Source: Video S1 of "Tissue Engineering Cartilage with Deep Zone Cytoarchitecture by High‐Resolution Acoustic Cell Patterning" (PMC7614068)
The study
The authors build devices that apply ultrasound standing waves to cartilage cells (chondrocytes) in a small chamber, and test whether this can be used in engineering cartilage tissue.

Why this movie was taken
It is a first test of the device on cells in liquid, before any hydrogel is used. Primary bovine articular chondrocytes from calf femoral condyle were strained to a single-cell suspension, fixed (so not alive) and stained with wheat germ agglutinin Alexa Fluor 488. The label is shown in red here, though green in the paper's figure. The liquid is PBS in the methods, culture media in the figure legend. One opposing pair of piezotransducers was driven at 6.7 MHz, 9 Vpp. Single-panel confocal fluorescence, one image per second; 21 frames, matching the 0-20 s after the field came on that the paper analyses (inferred; imaging began 5 s before the field). No clock or scale bar is printed.

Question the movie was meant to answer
Does the distribution of the suspended cells change during exposure to the ultrasound field, and if so how and how quickly?

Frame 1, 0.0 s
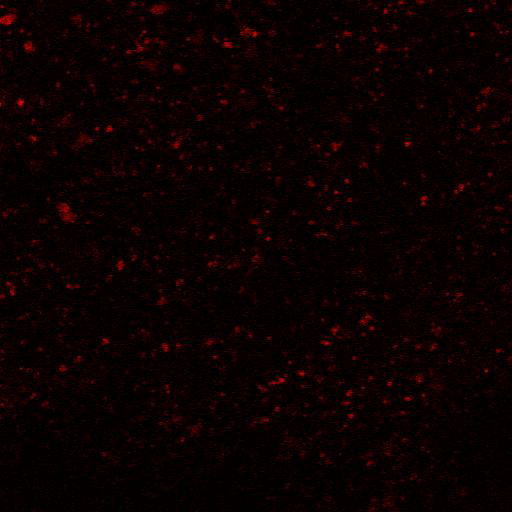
The system is a suspension of chondrocytes, the cells that build and maintain cartilage matrix. In articular cartilage each cell sits in dense collagen II and aggrecan, with an arrangement that varies by depth; here the cells have been freed from that matrix. Wheat germ agglutinin binds sialic acid and N-acetylglucosamine on their glycoproteins, so the signal reports where cells are, not what they are doing. Because they are fixed, they cannot crawl, signal or actively adhere, and any rearrangement must be physical: acoustic force, flow, settling or passive sticking.

The experiment asks whether a standing wave can position them. Cells denser and less compressible than the fluid are generally pushed toward pressure nodes, half a wavelength apart, or roughly 110 µm at 6.7 MHz in water.

At this moment the cells are essentially disordered. Single cells and small clusters lie scattered at irregular spacing, with no repeating bands or cleared lanes between them. A few larger clumps suggest incomplete dispersal or re-aggregation, and dimmer, blurred cells probably lie outside the focal plane. The close-up shows one short oblique row of cells, but an isolated row could be chance. This is the baseline against which any ordering can be judged.

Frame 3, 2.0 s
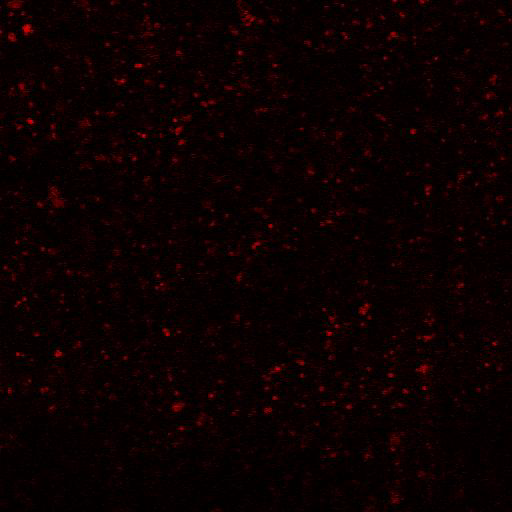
The suspended chondrocytes are carried by a flow while the standing wave begins to sort them, and the two motions separate in time. In the first second the dominant movement is transport: all regions drift the same way, but at one corner of the field two to three times as fast as at the opposite corner, so a shifting stage cannot explain it. Neighbours also slip sideways together, in opposite directions in different parts of the suspension and by up to about a sixth of the later file spacing. That is flow, from settling liquid or early acoustic streaming, and it cannot by itself make repeated lines.

In the next second the sideways motion becomes local. Cells just to either side of a line move toward it, and faint, evenly spaced files appear nearly parallel to the drift; the third of each gap nearest a line already holds about half of the cell signal, against a third at the start. That fits radiation force pushing cells to pressure nodes. Brighter cells and clumps close in faster than dim ones, as expected if the force grows with volume and drag only with radius (PMC5539529), although brightness also depends on focus.

Ordering remains patchy, with many cells between files.

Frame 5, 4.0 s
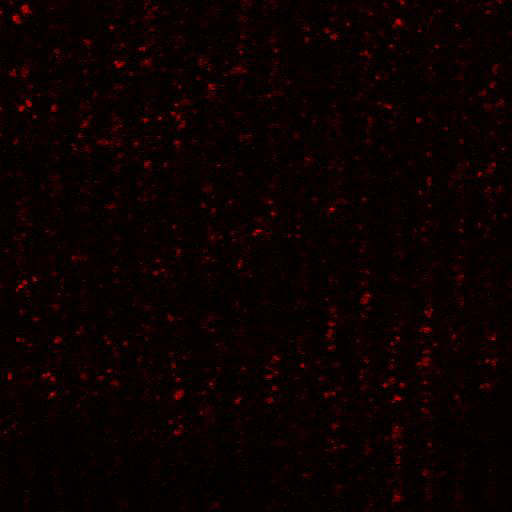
The standing wave is now the likeliest explanation for the ordering: chondrocytes are gathering into narrow, evenly spaced parallel files, as expected at pressure nodes from one transducer pair. Where lines were already forming, a loose group tightened almost into single file within two seconds, and a cell pair elsewhere slid sideways toward its nearest line as it drifted. Fainter files at the same spacing run through much of the rest, and almost two thirds of the cell signal now lies in the third of each gap nearest a line. The sideways slip that carried whole neighbourhoods in the first second has largely died out, as it should if cells are now restrained across the lines. Cells remain staggered along each file, fitting a field that pushes mainly across the lines.

The shared drift continues unevenly: slow in the best-ordered region, nearly absent at the edge beside it, and fastest toward the opposite corner. The least ordered cells lie along the edge next to that fast corner, not in it, so fast flow does not by itself prevent sorting. Flow along the files need not oppose it. One large clump dimmed steadily, probably by leaving the focal plane.

Ordering is incomplete, with many cells still between files, and without a scale bar the predicted 110 µm spacing cannot be checked.

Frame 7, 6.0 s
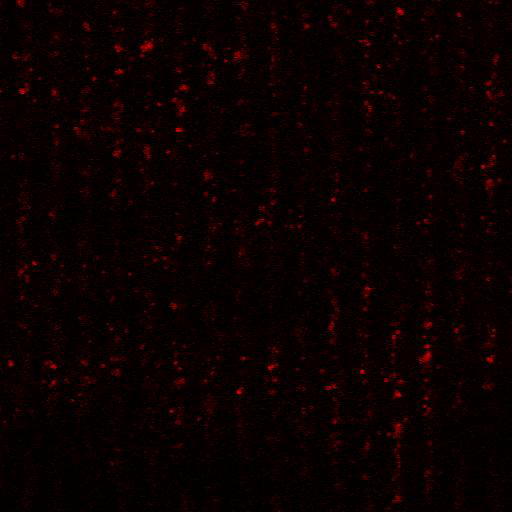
The standing wave's hold has spread into most of the suspension. Chondrocytes in the fast-drifting corner that were loosely scattered two seconds ago have gathered into short files that match the spacing of the established ones, and nearly three quarters of the cell signal now lies in the third of each gap nearest a line. That regularity fits one shared pressure pattern better than flow or chance clumping. One edge beside that corner still lags, with cells only weakly lined up.

The capture is uneven, which says something about the force. A neighbouring pair closes up on one line as it drifts, while a few cells roughly midway between lines ride the flow with little sideways movement. In a standing wave the radiation force falls to zero at both nodes and antinodes, so these laggards probably sit near antinodes and should be slow to join.

The drift along the files persists, fast in the newly ordered corner, and where the files formed first it has slowed to about a third of its opening speed. Cells are still being carried along the lines while held across them, and the files remain broken, with stragglers between.

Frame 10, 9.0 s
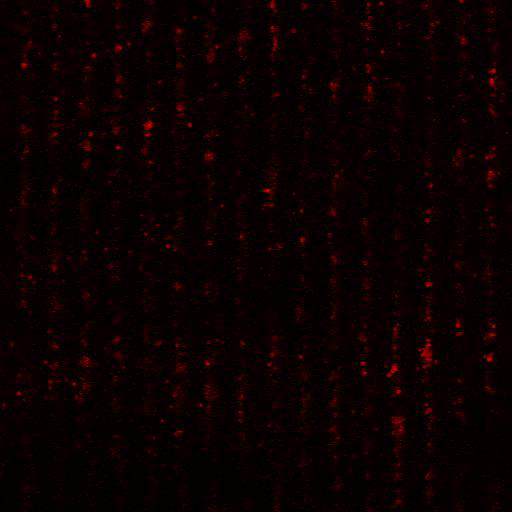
Most chondrocytes have moved from being captured to being held: about sixteen evenly spaced files now cross the field, with about 80% of the cell signal in the third of each gap nearest a line. Along the edge that is ordering last, cells advance by a little under a quarter of a file spacing each second, whereas the large clumps in the best-ordered region barely move. Flow that runs along the lines would not shift them anyway, so the steadiness of the lines is not the proof; the stronger evidence for nodes is that cells were drawn in from the gaps and now keep their sideways position.

The two flanks of the files are not equal. Between 6 and 9 s cells a quarter to a third of a spacing away on one flank close in by about 3% of a spacing per second, while those on the other flank make almost no progress. A weak steady push across the files, from flow or from unequal waves, would do this by helping the force on one side and cancelling it on the other.

Remaining capture is mostly tidying. A crooked chain of cells straightened onto its line, and in the best-ordered region loosely grouped cells packed into a tighter clump, perhaps helped by weak attraction between cells as they scatter sound, or simply by crowding at the node. A small group roughly midway between two files drifts without joining either, as weak force near an antinode allows.

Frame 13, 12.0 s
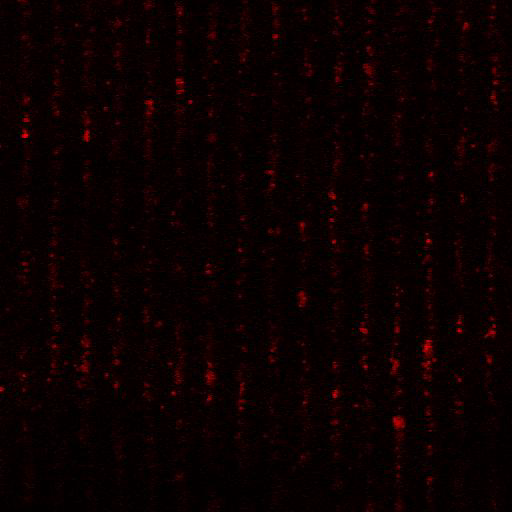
The pattern has passed from forming to filling in: the standing wave holds the same evenly spaced lines while chondrocytes complete them. Several files are longer and less broken, and along the edge that ordered last loose cells have tightened onto their lines. Drift along the files is still up to about a third of a file spacing per second in the fastest corner, but has now stalled around the cells and clumps at the opposite one.

Stragglers show again that the two flanks of a file differ. A small group about a third of a spacing away roughly halves that distance in three seconds. A lone cell at a similar distance, on the flank where capture has been slow, rides along with no sideways movement. Position near an antinode of an ideal standing wave would not explain this cell, but a weak push across the files would: on that flank it opposes the radiation force, so the balance point falls nearer the file. Smaller size, weaker acoustic contrast or a different depth could add to this.

One clump is now more compact and several cells are brighter, which could mean closer packing or movement into focus.

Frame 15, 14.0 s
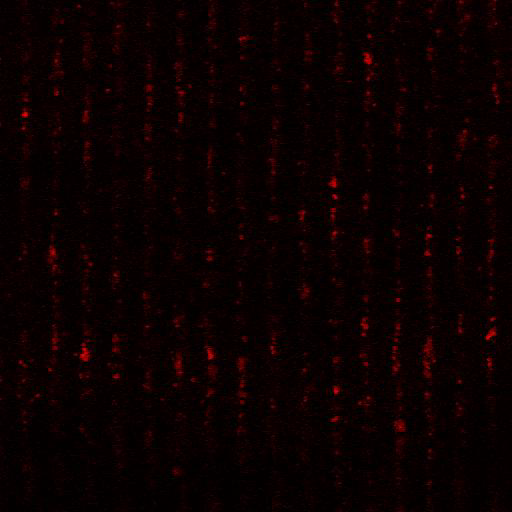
The suspension is close to a steady arrangement: the same lines persist at the same spacing, nearly nine tenths of the cell signal lies in the third of each gap nearest a line, and most change is now transport along the lines rather than new capture. In the fastest corner chondrocytes still advance about a third of a spacing per second without leaving their files; since that flow runs along the files, it carries cells without pulling them off.

Late capture continues slowly. At least two small cells or groups that began about a third of a spacing from a file closed part of the gap, while another lone cell at a similar distance kept its offset. The flank on which a cell lies continues to matter, as a weak push across the files would predict, though differences in cell size, acoustic properties or depth are not excluded for any one cell.

In the opposite corner the flow has begun to turn: about half of the cells, not only one large clump, now creep slightly against the general drift. This hints at recirculating flow, perhaps acoustic streaming, that is still changing during exposure. Elsewhere loose cells became a brighter, more compact clump while other clumps dimmed, so closer packing cannot be separated from changes in focus.

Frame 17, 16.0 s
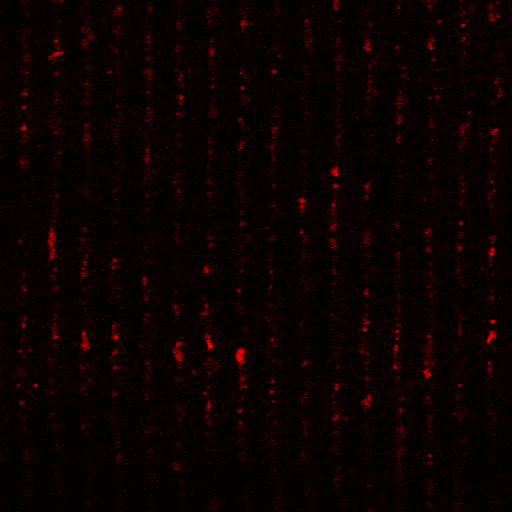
The standing wave keeps its hold on the lines while the liquid redistributes chondrocytes along them. The files keep nearly the same positions and spacing, yet drift varies smoothly across the suspension: just under a third of a spacing per second in the fastest corner, about half to two thirds of that in the middle, and slightly reversed in the opposite corner, where by the end of this interval about three quarters of the cells move backward. Dim single cells reverse as well as bright clumps, so neither clump size nor drag at a surface can be the reason. This strengthens the case for circulating flow, possibly acoustic streaming or convection from a warming chamber.

Packing continues within files. Two neighbouring groups joined into one narrow, elongated cluster, and another clump became compact and brighter while keeping its line. Other clumps faded with little lateral movement, so movement in depth probably also changes which cells are in focus.

One small straggler near midway between files kept its offset as it drifted, as expected for weak force near an antinode. Sideways capture is now minor.

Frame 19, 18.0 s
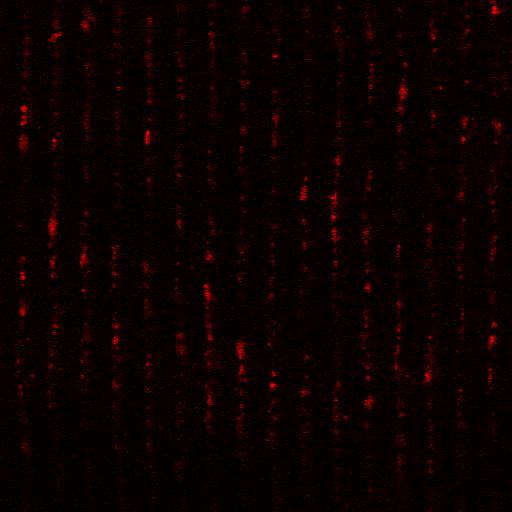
The trapped pattern is holding. The files keep nearly the same positions and spacing, and the chondrocytes mainly travel and regroup along them, as expected once pressure nodes have collected most of the mobile cells; about nine tenths of the cell signal is now in the third of each gap nearest a line, and that share has stopped rising. The flow gradient persists: cells advance just under a third of a spacing per second in the fastest corner and roughly half to two thirds of that in the middle. In the opposite corner most cells and clumps continue backward, so the reversal is a lasting change of flow rather than a few stuck clumps, which still fits recirculation.

Within files, the elongated cluster formed earlier shortened while drifting, and two loose groups became compact and brighter. Unequal speeds along a node could crowd cells together, perhaps with weak acoustic attraction. Other clumps faded without leaving their lines, so changing depth remains an alternative.

Two stragglers differ. One small cell or group near midway crept slightly toward a file, consistent with weak force near an antinode. Another, about a third of a spacing away, barely moved in either direction; it may rest on a surface or feel too little net force, and neighbouring drift is also slight.

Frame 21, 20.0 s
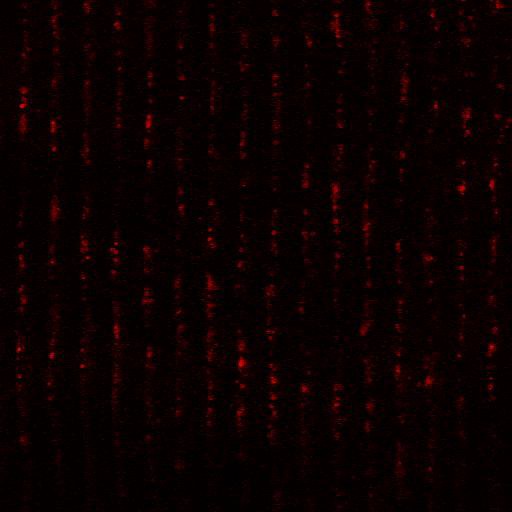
The suspension ends in a dynamic steady state: the standing wave holds about sixteen files at almost unchanged spacing, while flow keeps sliding chondrocytes along them. Where drift is fastest, cells and clumps still advance between a quarter and a third of a spacing per second. In the opposite corner about four fifths of the cells now move backward, some at up to a tenth of a spacing per second, so the arrangement is steady although the flow is not. The lines are not perfectly rigid either: at one corner the files have come to lean outward by roughly a tenth of a spacing, which could be flow pressing on trapped cells or a small shift of the field.

Brightness often changes more than position. In one file a faint group brightened within a second, then dimmed as the cell behind it brightened, and two neighbouring clumps elsewhere exchanged brightness while barely moving. Movement through the focal plane explains this better than packing, so some compaction I described earlier may be partly a focus effect.

A few cells remain off the lines. Overall, ordering reached half its final level in about 3–4 s and about nine tenths by 10 s, then mostly held. Because the cells are fixed, this shows physical patterning only, and whether it outlasts the field is untested here.

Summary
Fixed chondrocytes, located by wheat germ agglutinin on their surface sugars, cannot crawl or signal, so any rearrangement must be physical. At 0 s they lie scattered as single cells and clumps with no repeating order. In the first second flow dominates, carrying neighbours together, partly sideways. By 2 s cells near a line move toward it from both sides and faint files appear; by 4 s narrow, evenly spaced files are clear in one region and emerging elsewhere. By about 9 s the last poorly ordered edge is joining, giving about sixteen parallel files. From 9 to 20 s the files hold to within about a tenth of a spacing while cells slide along them, fastest at one corner and, at the opposite one, slowing, stopping and then reversing. Convergence from the gaps, and the loss of the early sideways slip, fit radiation force pushing cells toward pressure nodes, with weaker restraint along them. Liquid flow, possibly acoustic streaming, probably carries them lengthwise. Late changes are mainly regrouping, slow capture of stragglers and changes in brightness.

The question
Yes: the suspended cells change from scattered to evenly spaced parallel files. The third of each gap nearest a line holds 33% of the cell signal at 0 s, as chance predicts, then about 63% at 4 s, 80% at 9 s and 89% by 14 s, with little change afterward. Ordering reaches half its final level in about 3–4 s and about nine tenths by 10 s. The movie answers how the distribution changes clearly; how quickly depends on field onset at 0 s, which is inferred. Attribution to ultrasound is strong but indirect: there is no field-off control here, the drift is already present in the first interval so its cause is open, and without a scale bar the expected spacing of about 110 µm cannot be checked.

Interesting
1. Drift along files differs across the suspension and changes with time: at one corner it falls from about a tenth of a spacing per second to zero by 10–12 s, then reverses, for single cells as well as clumps. This could be recirculating acoustic streaming or convection from warming, which could make cell density uneven along each line. I am confident of the gradient and the reversal, less so of the cause. Submicron tracer beads, imaged before, during and after the field, would test it.

2. Cells a quarter to a third of a spacing from a file were captured well on one flank (about 0.15 of a spacing in 3 s) and poorly on the other (under 0.05). A weak cross-flow or unequal waves from the two transducers could bias the trap. My confidence in the asymmetry is good, in its cause low; size, compressibility and depth may still matter for single cells. Swapping or rebalancing the two transducers, with beads of known size, would separate these.

3. Groups within files became compact and brighter, while others faded. Crowding or weak acoustic attraction could increase cell contact, which might matter for living chondrocytes, but focus changes explain at least some of this. My confidence in true packing is low. Fast z-stacks, then imaging after the field is switched off, would show whether clusters are real and persist.

